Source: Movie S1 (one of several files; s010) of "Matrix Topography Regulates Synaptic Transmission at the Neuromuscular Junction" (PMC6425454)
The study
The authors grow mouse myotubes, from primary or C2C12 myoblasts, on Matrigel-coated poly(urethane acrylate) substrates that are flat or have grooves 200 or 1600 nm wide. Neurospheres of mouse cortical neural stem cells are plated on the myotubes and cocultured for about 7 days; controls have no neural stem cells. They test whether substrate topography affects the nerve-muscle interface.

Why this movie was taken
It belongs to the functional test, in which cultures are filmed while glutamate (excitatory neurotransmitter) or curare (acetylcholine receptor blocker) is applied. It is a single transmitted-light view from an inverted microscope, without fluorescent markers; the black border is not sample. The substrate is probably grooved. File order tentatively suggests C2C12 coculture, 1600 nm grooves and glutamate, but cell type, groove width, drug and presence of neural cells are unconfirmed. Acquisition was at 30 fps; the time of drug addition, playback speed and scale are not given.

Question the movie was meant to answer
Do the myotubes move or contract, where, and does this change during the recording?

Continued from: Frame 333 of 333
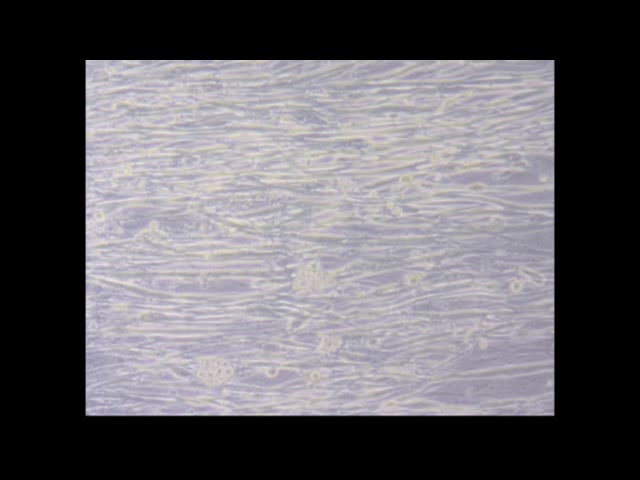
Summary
In a working nerve-muscle culture, glutamate excites neurons, acetylcholine released from motor endings depolarises the myotube, and calcium from the sarcoplasmic reticulum lets actomyosin shorten it. Curare blocks the receptor step. Here long, mostly parallel cells, many probably fused myotubes, stay attached through frames 1 to 333 (about 11 s, if playback matches the 30 fps acquisition). Compact clusters and round cells lie among them, unidentified.

A few myotubes contract and relax repeatedly while most of the sheet rests. A long oblique strand shortens, its two ends converging and its middle bowing sideways, around frames 37–42, 49–60, 79–102, 197–208, 215–219, 232–237, 295–306 and 318–333. A rounded myotube end facing a cell-poor gap is drawn in by about a fifth of its profile length at frames 25–36 and 220–237, by less at 261–266, and again from 330. Fanned edge fibres shift at 37–48, 238–243, 255–260, 284–294 and 301–306. Displacements reverse and neighbours stay put, so they are not drift. At frame 115 (about 3.8 s) the whole sheet jumps slightly, then drifts slowly, oblique to the shared axis.

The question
Myotubes do contract, locally and out of step with one another; parts of the oblique strand move together. Activity changes. These three sites are active from frame 25 to 102, all rest from 103 to 196 (about 3 s), and are then active more often to the end. The rest began before the jump at frame 115, so it cannot be assigned to whatever caused the jump. Weaker movements near the capsule-shaped profile and below the long curved myotube continue during the rest.

The jump may mark drug addition, but this is a guess. In another nerve-muscle coculture, glutamate raised contraction frequency and tubocurarine stopped contraction at once, with slow recovery (PMC7599749). The later activity here would fit glutamate better than a complete curare block, but spontaneous bouts fit too. The movie does not show that nerve contacts work. A new image arrives only about every 0.2 s, so brief twitches and exact durations are uncertain.

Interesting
1. The oblique strand shortens along most of its length together while the myotube end and edge fibres keep other times. It may be one syncytium or a coupled group, each site with its own pacemaker or nerve contact. The separate timing is fairly certain, the cause is not. Test with calcium imaging, membrane labelling and α-bungarotoxin plus presynaptic staining.

2. Contraction pauses for about 3 s and returns at a higher rate. This could be ordinary bursting, a mechanical disturbance or a delayed drug response. Confidence is moderate for the change and low for the cause, from one short field. Test with longer baselines, a vehicle addition with the same disturbance, and glutamate with and without curare.

3. Most aligned myotubes stay still beside contracting ones, and the compact clusters show no resolved processes. Sparse innervation, uneven maturity or firm adhesion could each limit activity to a few cells. Confidence is low. Test with electrical stimulation, direct acetylcholine, α-actinin and βIII-tubulin staining: a wider response to stimulation would point to missing drive.

